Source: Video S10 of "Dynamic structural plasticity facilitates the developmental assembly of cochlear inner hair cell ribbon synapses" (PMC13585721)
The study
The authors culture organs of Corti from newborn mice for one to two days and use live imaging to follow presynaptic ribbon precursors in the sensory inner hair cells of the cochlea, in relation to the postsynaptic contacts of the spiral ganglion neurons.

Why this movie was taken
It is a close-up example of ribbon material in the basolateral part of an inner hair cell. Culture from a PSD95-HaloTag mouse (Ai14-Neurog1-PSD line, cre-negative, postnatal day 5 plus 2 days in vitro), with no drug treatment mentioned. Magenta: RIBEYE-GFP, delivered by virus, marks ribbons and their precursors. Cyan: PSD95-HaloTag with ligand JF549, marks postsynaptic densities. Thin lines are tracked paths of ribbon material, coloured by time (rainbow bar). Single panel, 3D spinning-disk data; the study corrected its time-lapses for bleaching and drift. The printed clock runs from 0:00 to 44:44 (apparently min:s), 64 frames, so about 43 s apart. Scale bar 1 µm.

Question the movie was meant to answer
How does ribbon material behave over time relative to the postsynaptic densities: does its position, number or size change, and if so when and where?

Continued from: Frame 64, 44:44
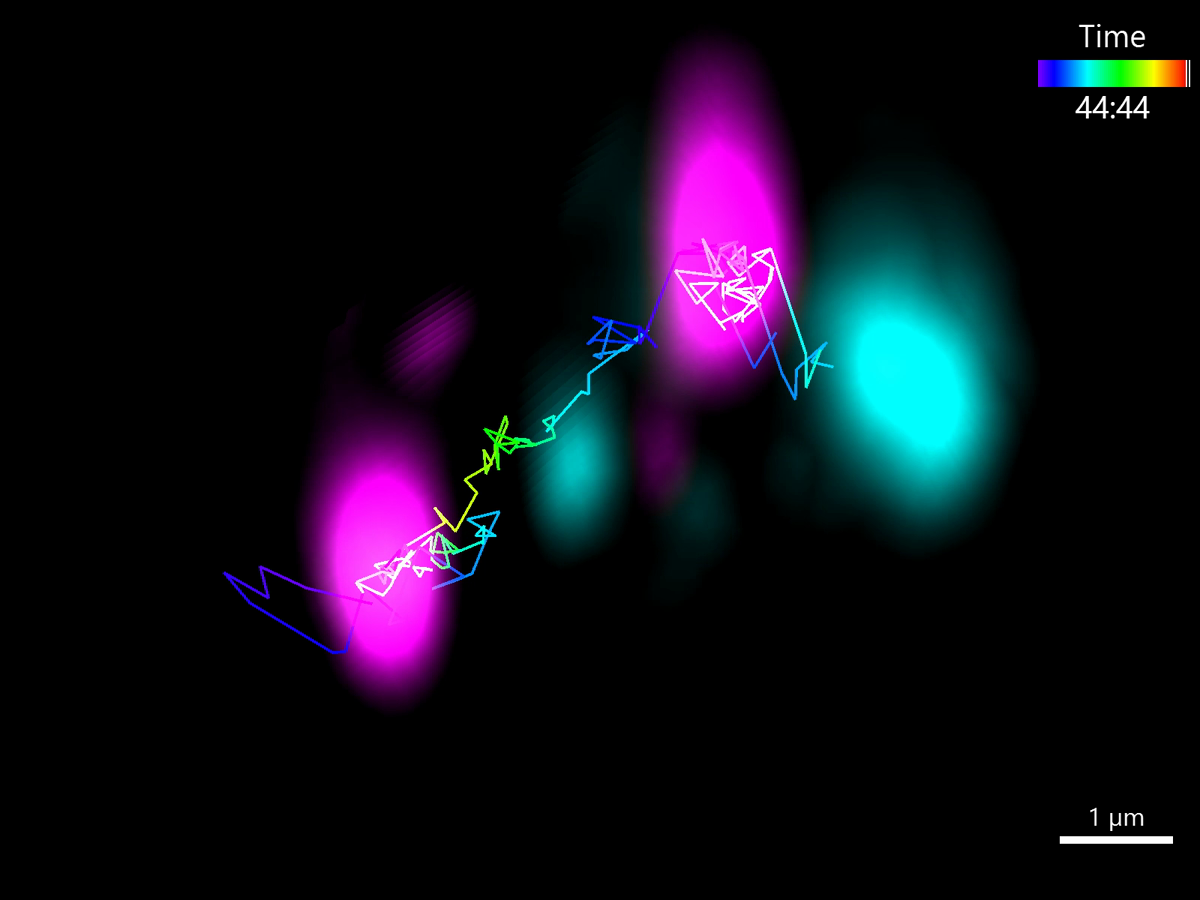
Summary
In the immature inner hair cell, ribbon material is still being sorted among developing contacts, where RIBEYE ribbons should face PSD95-scaffolded receptors in spiral ganglion neuron terminals. A small precursor reaches a weak PSD95 cluster by 7:49 and then stays with it, usually within about 0.4 µm, to the end, consistent with loose capture; whether it is the fainter spot that wandered before 4:16 is doubtful. A second ribbon separates from the large mass, at first reversibly, and travels about 1.1 µm between 11:22 and 17:02. It pauses, creeps onward and joins the precursor around 35:30, about 3 µm from its start. One body remains until 44:44, so fusion is probable, after a similar blend at 33:22 had resolved. Directed bouts suit the slow, stop-and-go microtubule transport described in mouse inner hair cells (PMC11042220), but diffusion or tissue movement could contribute. The main ribbon closely overlaps the strong PSD95 cluster until 21:18, swings on and off it until about 32:00, and from 34:05 lies beside it without bright overlap. A satellite RIBEYE body also leaves the mass between 19:10 and 26:16, with PSD95 moving alongside it from 23:26; its fate is unclear. Other RIBEYE spots come and go, often at the edge of the imaged depth.

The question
The movie answers this partly. Position clearly changes: the precursor settles near weak PSD95 by 7:49, and the second ribbon leaves the large mass between 11:22 and 34:05. The main ribbon's centre lies about 1.0 µm from the strong PSD95 centre at 0:00, 0.3 to 0.4 µm around 17:02 to 21:18, and about 2.0 µm at 44:44, in projection. The PSD95 side makes most of that late shift, about 1.4 µm against 0.5 µm for the ribbon. Number probably falls locally, as two bodies at 34:48 become one from 35:30 onward, at a PSD95 cluster that persists to the end. Total number is uncertain, because the early separation may be resolution rather than splitting and other bodies cross the imaged depth. The joined body's bright core is longer than the earlier precursor's, about 1.4 to 1.9 against 1.2 µm, but blur, tilt and saturated brightness prevent reliable sizing.

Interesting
1. Ribbon material may pass between neighbouring contacts: the second ribbon starts beside the strong PSD95 cluster and joins a precursor beside a weak one. The journey is well supported, functional transfer is not. Earlier work also left open whether apparent fusions mix material or are reversible tethering (PMC11042220). Photoconvertible RIBEYE, with and without microtubule disruption, could test it.

2. The postsynaptic side may consolidate too. A PSD95 cluster separate from the strong one at 27:42 is indistinct at 34:05, when the strong cluster's fringe extends to its place. Merging is possible, but confidence is low because tilt or depth could hide it. Sparse labelling of individual terminals with super-resolution imaging would show whether they share a terminal.

3. Ribbon and PSD95 sometimes move together: a PSD95 cluster travels about 2 µm with the satellite between 23:26 and 26:59, while the main pair ends farther apart. Coupling across the cleft could be flexible, and whole contacts might move, though local tissue movement may explain the shared steps; confidence is low to moderate. Tracking with membrane and Bassoon markers, then electron microscopy of the same synapse, could separate sliding from tilt.

